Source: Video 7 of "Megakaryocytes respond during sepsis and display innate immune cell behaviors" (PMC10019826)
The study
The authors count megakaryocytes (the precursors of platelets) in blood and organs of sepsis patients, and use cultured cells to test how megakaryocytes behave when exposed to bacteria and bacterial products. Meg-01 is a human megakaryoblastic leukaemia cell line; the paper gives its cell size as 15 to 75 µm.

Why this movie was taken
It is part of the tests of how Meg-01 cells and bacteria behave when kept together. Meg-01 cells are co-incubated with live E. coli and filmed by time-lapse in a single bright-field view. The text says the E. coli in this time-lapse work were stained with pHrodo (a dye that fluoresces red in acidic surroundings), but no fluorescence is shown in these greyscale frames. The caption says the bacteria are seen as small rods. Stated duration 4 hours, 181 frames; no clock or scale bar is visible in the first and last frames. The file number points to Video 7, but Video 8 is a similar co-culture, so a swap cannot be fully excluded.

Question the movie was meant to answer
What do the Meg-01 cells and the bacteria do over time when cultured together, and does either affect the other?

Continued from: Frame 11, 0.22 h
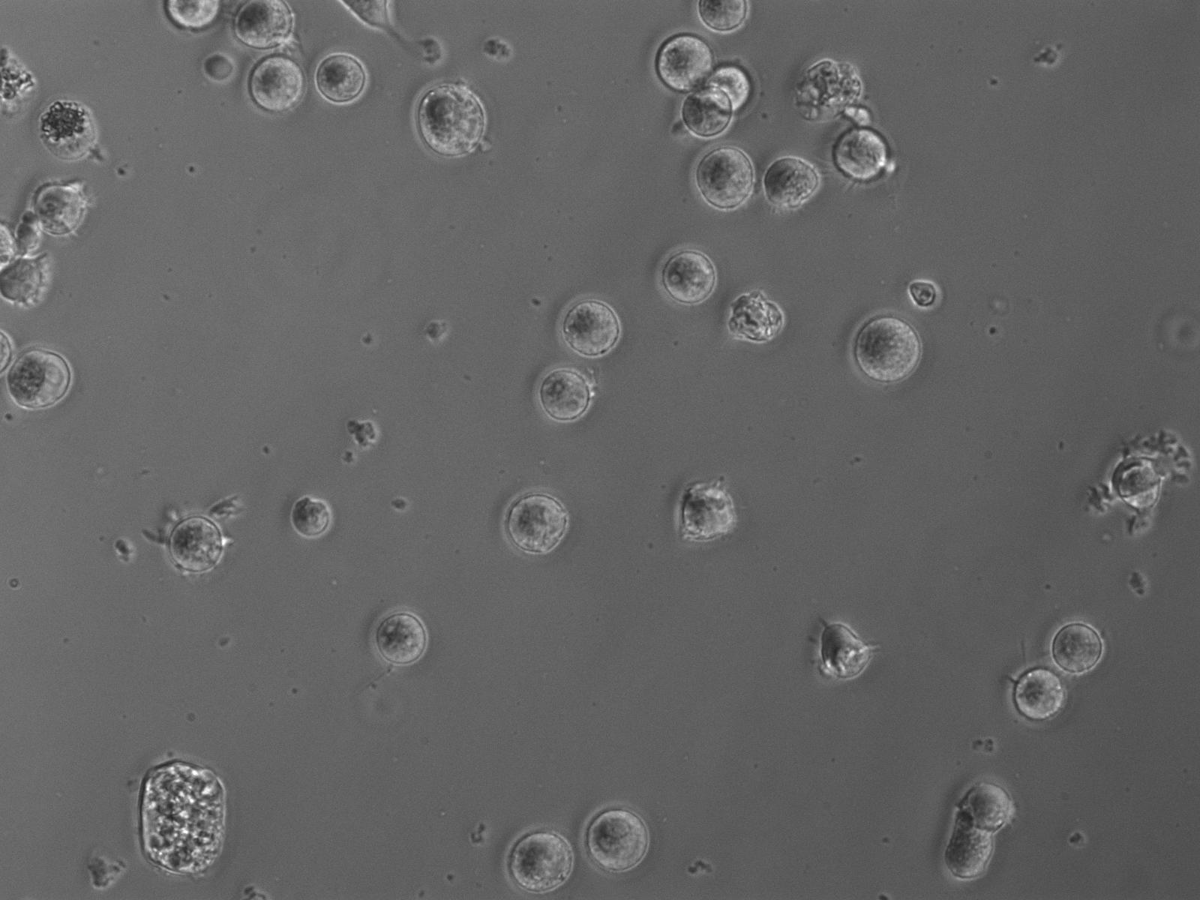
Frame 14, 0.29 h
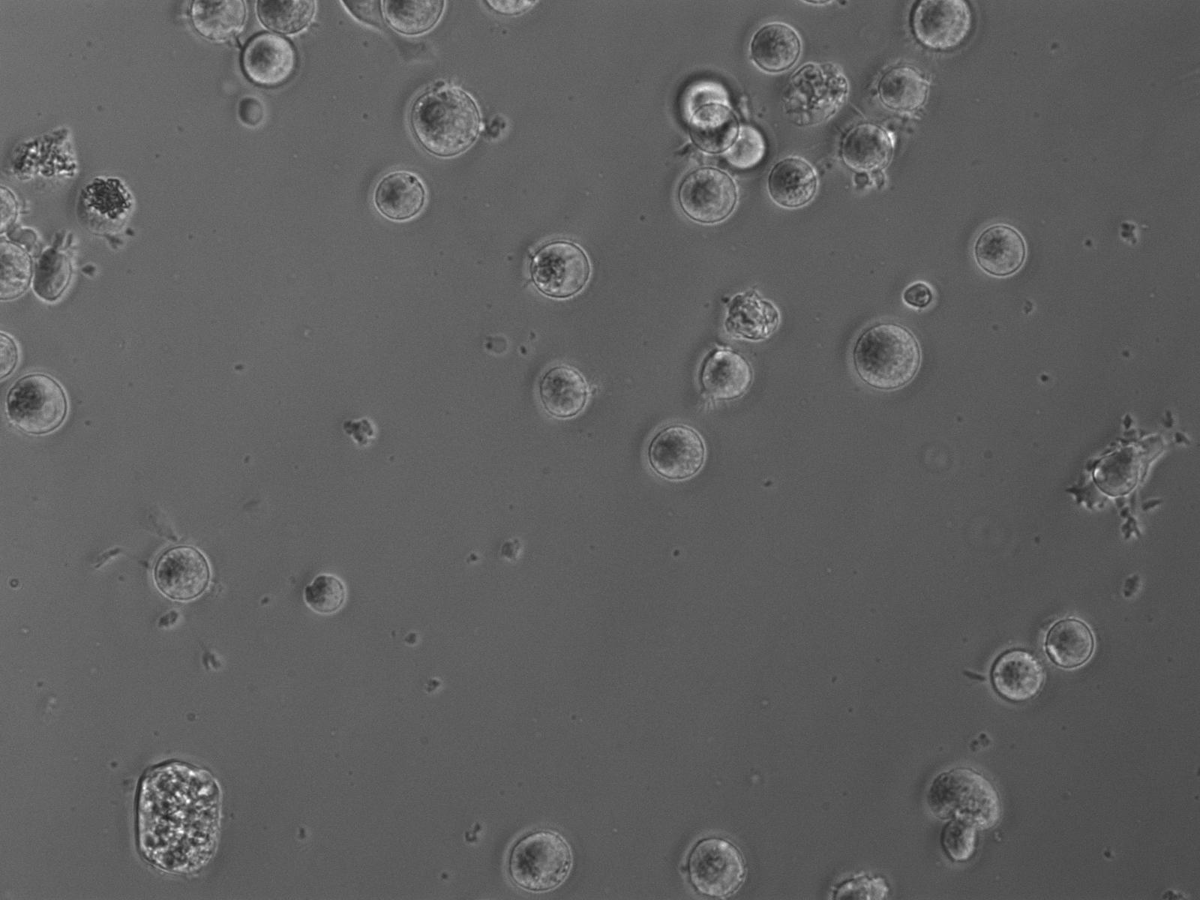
Brief anchorage followed by release still governs the loose Meg-01 cells. Both angular central cells are swept away. One looks rounder with fine spikes after its first step, while the other tapers again as it drifts, so their angular shapes marked no lasting attachment and favour tilting or reversible contraction. The smooth cell by the tufted central cell creeps off, then speeds away. Another drifter meets the crumpled central cell, pivots beneath it and shows tufts at two poles; rolling could expose these, though new projections are possible.

The pieces around the left spiky cell scatter while its body stays round, strengthening the case for loose debris or clumps. At the right, the debris-bearing cell draws out toward attached pieces over successive steps, suggesting spreading or pulling. The two-lobed cell changes to a broad upper body above a smaller lobe, from reshaping or rotation.

A rod-like object now lies beside one cell of the lower right pair, but it looks long for a single E. coli and may be a shed projection. Uptake remains unproven.

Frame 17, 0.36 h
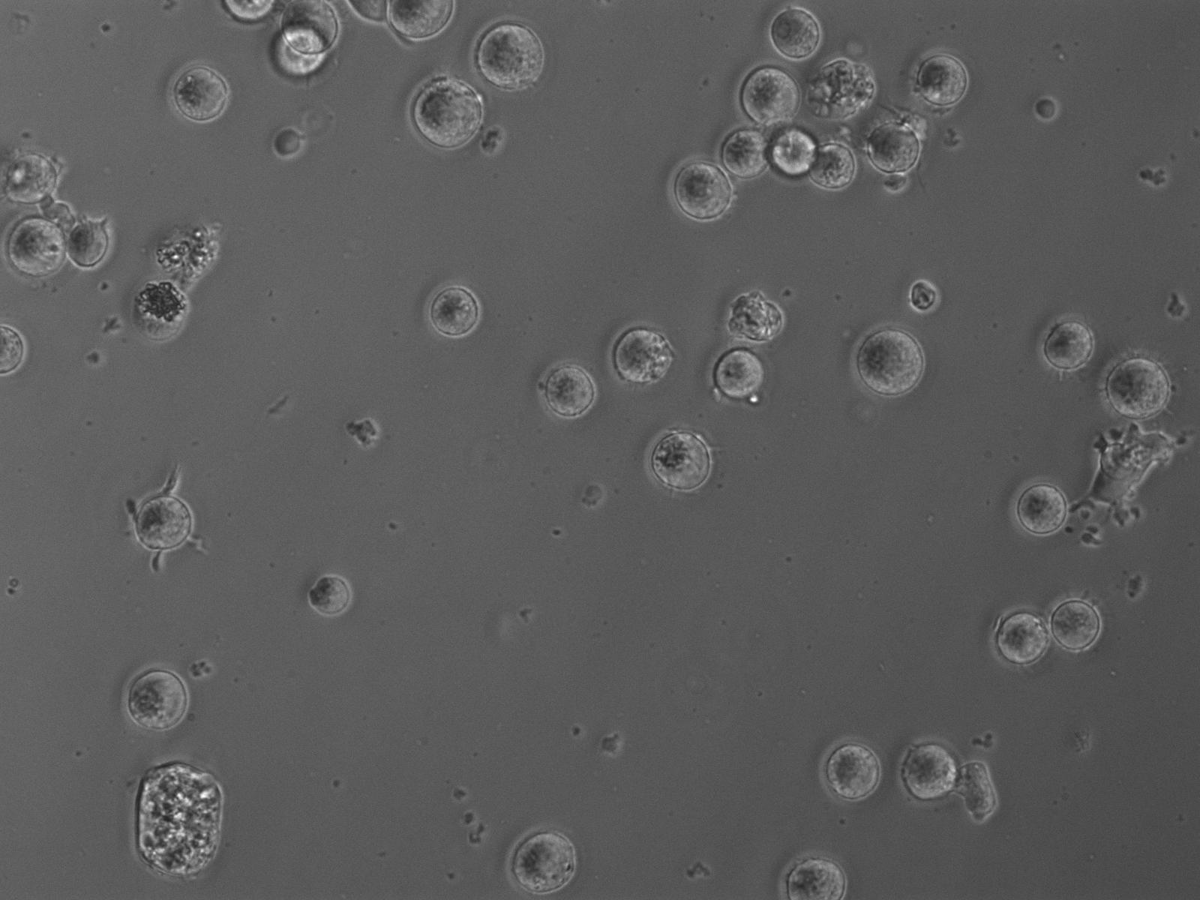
One debris-bearing Meg-01 cell, at the right, now loses its round form and flattens. Its body first draws out into a broad lobe, then becomes a thin, angular sheet with a long tail. Attachment and active spreading would explain this, as would collapse of a dying cell. Two drifters slow beside it, so this cell may be another obstacle to the flow.

The left spiky cell moves about a cell width against the drift over the last two steps, and rod-like or tapered pieces now radiate from several points on its surface. This weakens my view that they are only loose debris: projections or adherent material fit better, though bacteria remain unproven.

The two-lobed cell resolves into a round cell and a small elongated companion, favouring two cells in contact over a bulge. The stacked cluster settles into a row. The rod beside the lower right pair drifts away, so it was not firmly bound. Uptake remains unproven.

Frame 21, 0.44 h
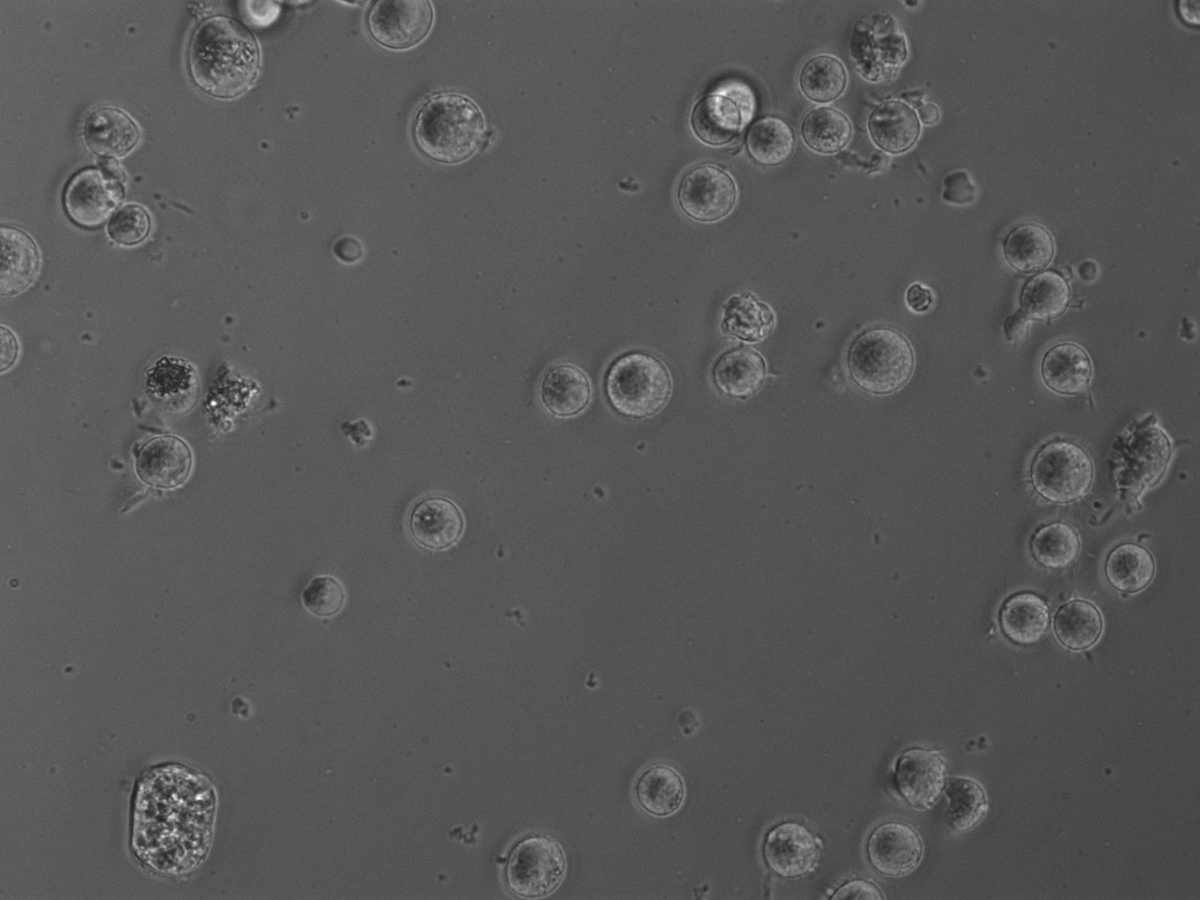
The pieces stuck to the Meg-01 cells keep rearranging, so most contacts remain weak and reversible. At the right, the flattened cell loses its long tail and draws in over successive steps to a ragged, compact body. This weakens my reading of lasting spreading; retraction, partial detachment or turning of a damaged sheet fits better. The elongated companion in the lower right pair gradually rounds up, by contraction or rotation.

Several loose cells at the upper right carry rod-like or paddle-shaped pieces that change position within a minute. A lobed fragment lies against one, then is left behind as the cell drifts on. The previously smooth cell below the crumpled one also gains side pieces, mostly gone by the end. These are probably shed fragments or clumps, possibly bacterial, and are too long for typical single rods.

The left spiky cell again moves against the drift, by about a cell width, nearly meeting the dark granular cell. Pulling or a local eddy remains possible. Uptake and killing remain unproven.

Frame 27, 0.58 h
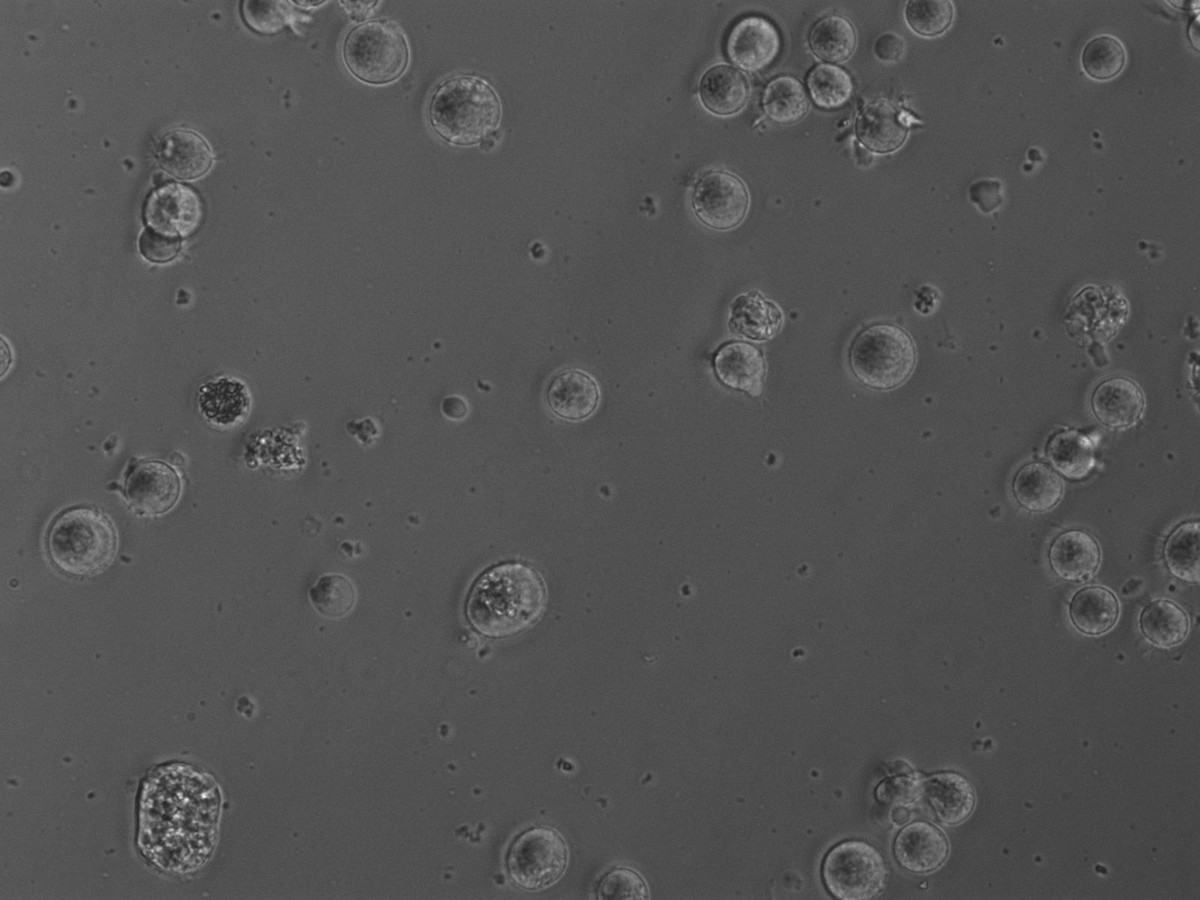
At least two cells in the Meg-01 culture are now breaking up. A small, compact cell right of the crumpled one keeps its outline at first, then opens, sheds faint material and ends as a few dark granules. This fits a dying cell or apoptotic body rupturing. At the lower right, one cell of the pair blurs, then becomes a cluster of small rounded lobes while its partner stays smooth, consistent with heavy blebbing or fragmentation. Many neighbours look intact, so this is not general killing. Ongoing culture death could explain it as well as bacterial toxicity.

The ragged cell at the right, which I thought might be spreading, is swept out of view, so it was not lastingly anchored. Above it, a drifting pair turns about itself yet stays in contact, a firmer hold than most earlier encounters.

The left spiky cell shifts toward an arriving smooth drifter, and its long rods are mostly gone by the end, so they were weakly held or retracted. Bacterial uptake remains unproven.

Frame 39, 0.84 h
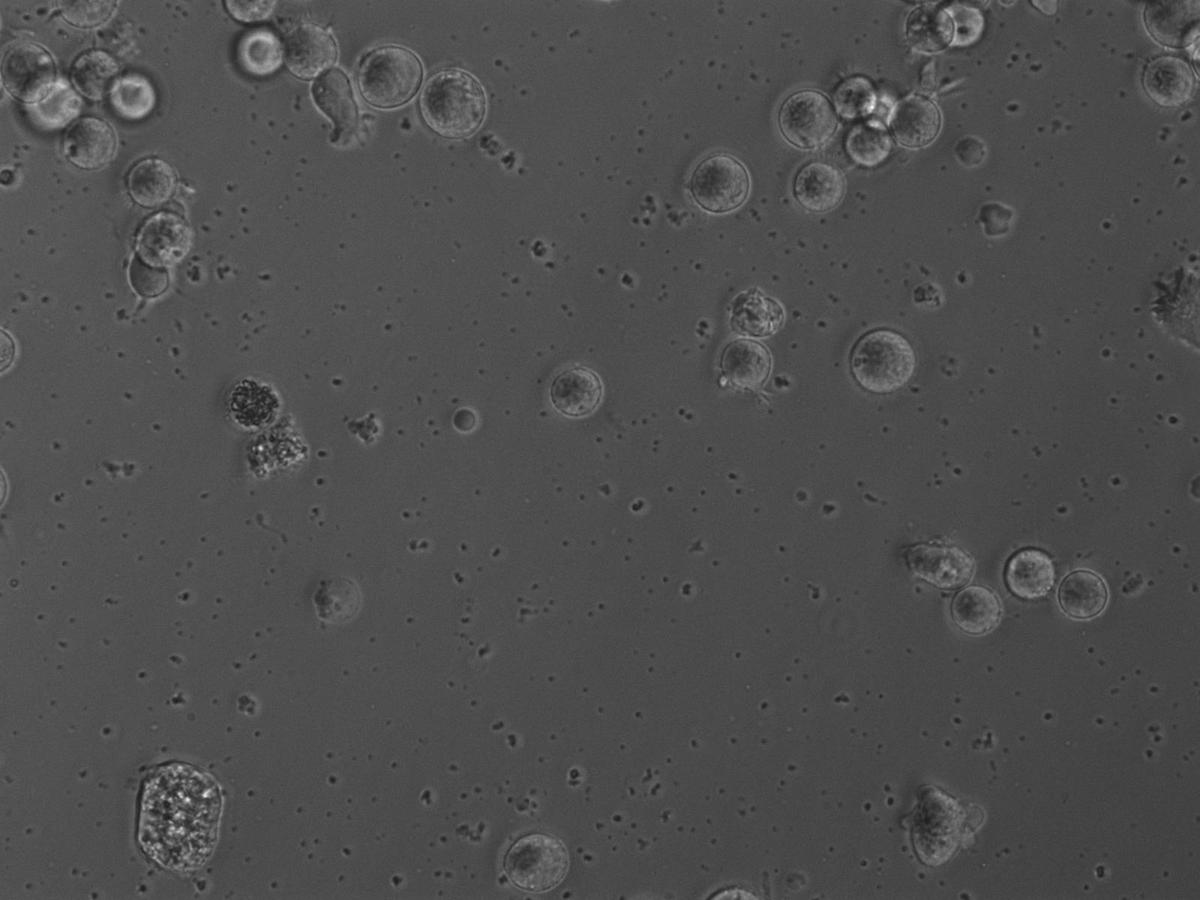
The culture floor is now collecting small particles, probably including the first bacteria visible in number. They increase steadily through the interval, and many are short specks about a tenth of a Meg-01 cell's width, the size expected of E. coli. The several-fold rise in about 15 minutes is too fast for division alone, so settling or inflow must contribute; some specks may be debris from broken cells. They scatter between cells, with no clear crowding onto them.

Drifting cells pile up against slow neighbours at the upper left. One wedged there becomes elongated with a tapering tail; flow could stretch it, or it may be extending a process.

The left spiky cell moves steadily against the drift to the view's edge while a neighbour is swept the other way. This weakens my eddy explanation and favours crawling or pulling.

At the lower right, the cell group disperses, leaving a ragged, granular cell with a pale bulge, consistent with continuing injury. Most other cells stay smooth and round; uptake remains unproven.

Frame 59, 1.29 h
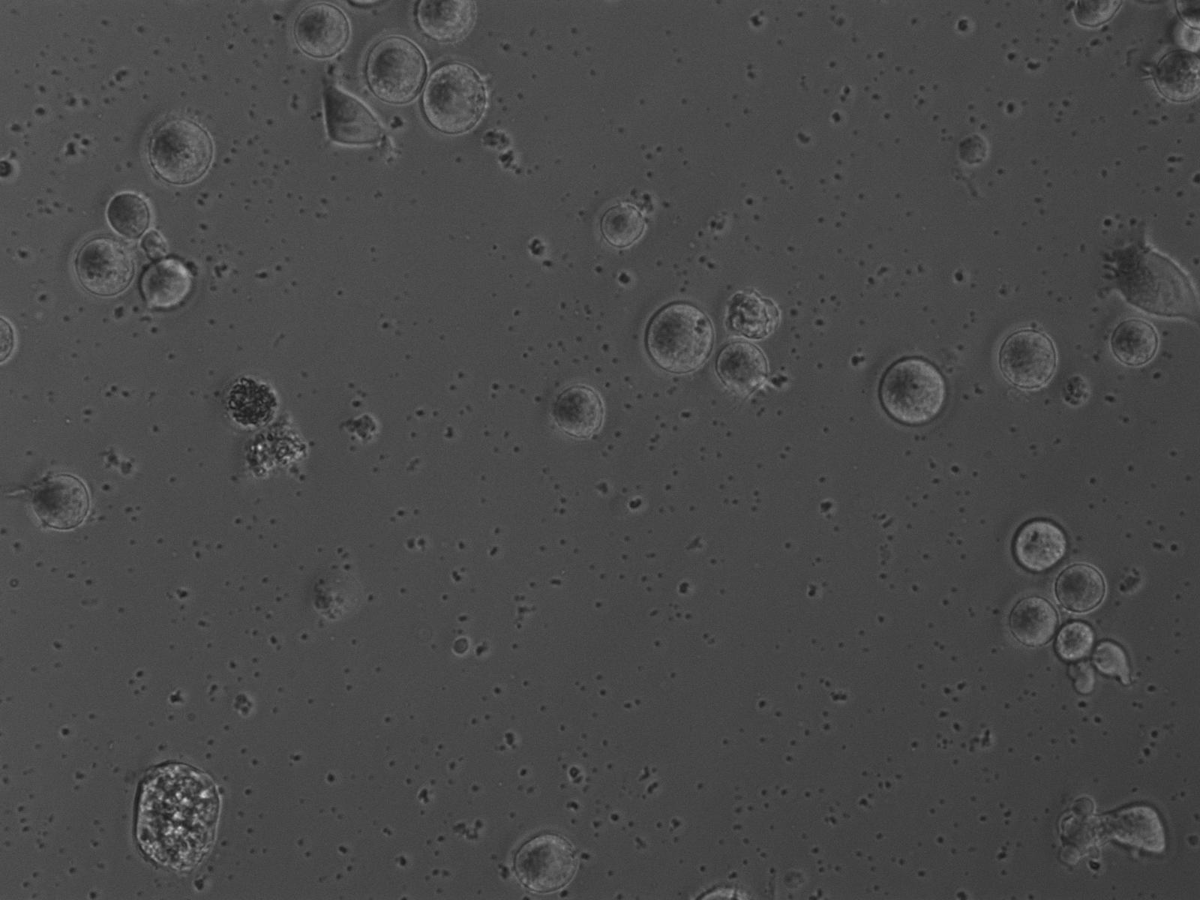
A few Meg-01 cells now act as adherent, shape-changing cells rather than passive drifters. The tailed cell at the upper left broadens by about 1.0 h into a flat wedge and keeps it for nearly 20 minutes while loose neighbours pass, favouring active spreading over flow stretching. At the right edge, a large flattened cell with a ragged, spiky margin gradually extends into view.

In the small group at the right, one member pinches into two joined bodies by 0.98 h, throws out an arm about a cell width long at 1.11 h, withdraws most of it within two minutes and puts out two more by 1.20 h. Cycles this fast fit contraction-driven blebs or pseudopods better than platelet-forming processes, though a dying cell could do the same; no speck is visibly captured. The lower right cell I called injured also moves as two bodies joined at a waist, one smooth and lengthening, one blebbing, over about three cell widths. Crawling or a cell dragging a damaged partner would fit.

Floor specks nearly double to about 390 resolved by 1.29 h. They hold their positions and new ones appear at scattered places, so settling explains this better than division, and no colonies form. A pale granular cell fades to a ghost, probably lysed, while most others stay intact.

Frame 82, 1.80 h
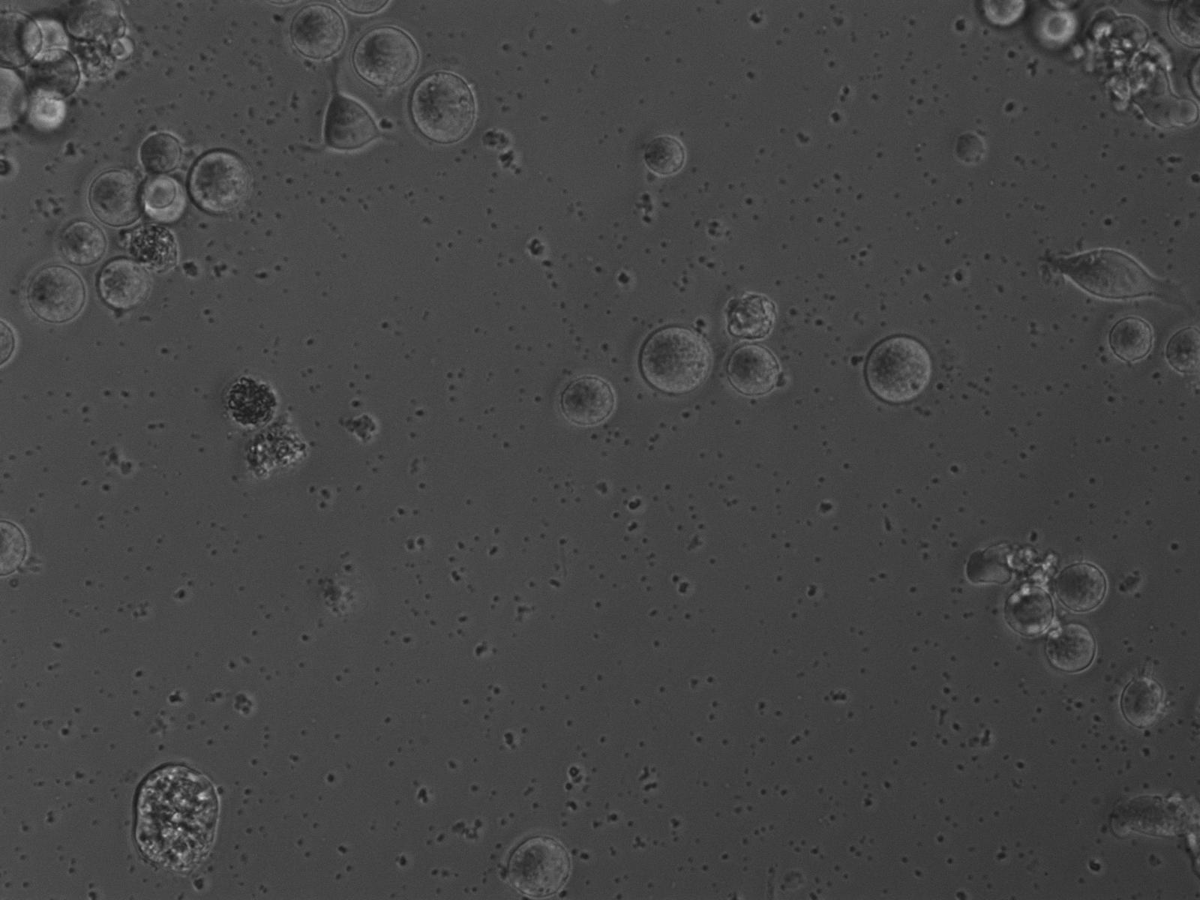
Some Meg-01 cells are now holding on and remodelling while others gather into loose aggregates. At the upper left, separate cells and newcomers, one of them dark and granular, come together, briefly overlap, then settle as a group of about eight. They slide past one another, so the contacts hold but stay weak. Flow probably brings them together, and bacterial or debris-derived bridging is unproven.

The wedge cell stays put but narrows, leaving thin processes at its corners. From about 1.47 h one of them reaches a dark particle, about a fifth of the cell's width, that had lain still on the floor; the particle then shifts about at the process tip, so it is probably stuck there. It could be a bacterial clump or debris. The flattened cell at the right edge retracts its broad margin into a spindle. Both changes fit contraction around persistent adhesions.

At the lower right, a smooth round cell turns lumpy by about 1.5 h and within minutes becomes a clump of bright lobes, consistent with apoptotic blebbing, while adjoining cells stay intact. The presumed crawler there keeps changing shape and ends as a pale, ragged sheet, so damage is again plausible.

Floor specks keep their places and increase only modestly, from about 390 to 460 by 1.53 h, with new ones scattered rather than beside old ones. Rapid bacterial growth is not evident; uptake remains unproven.

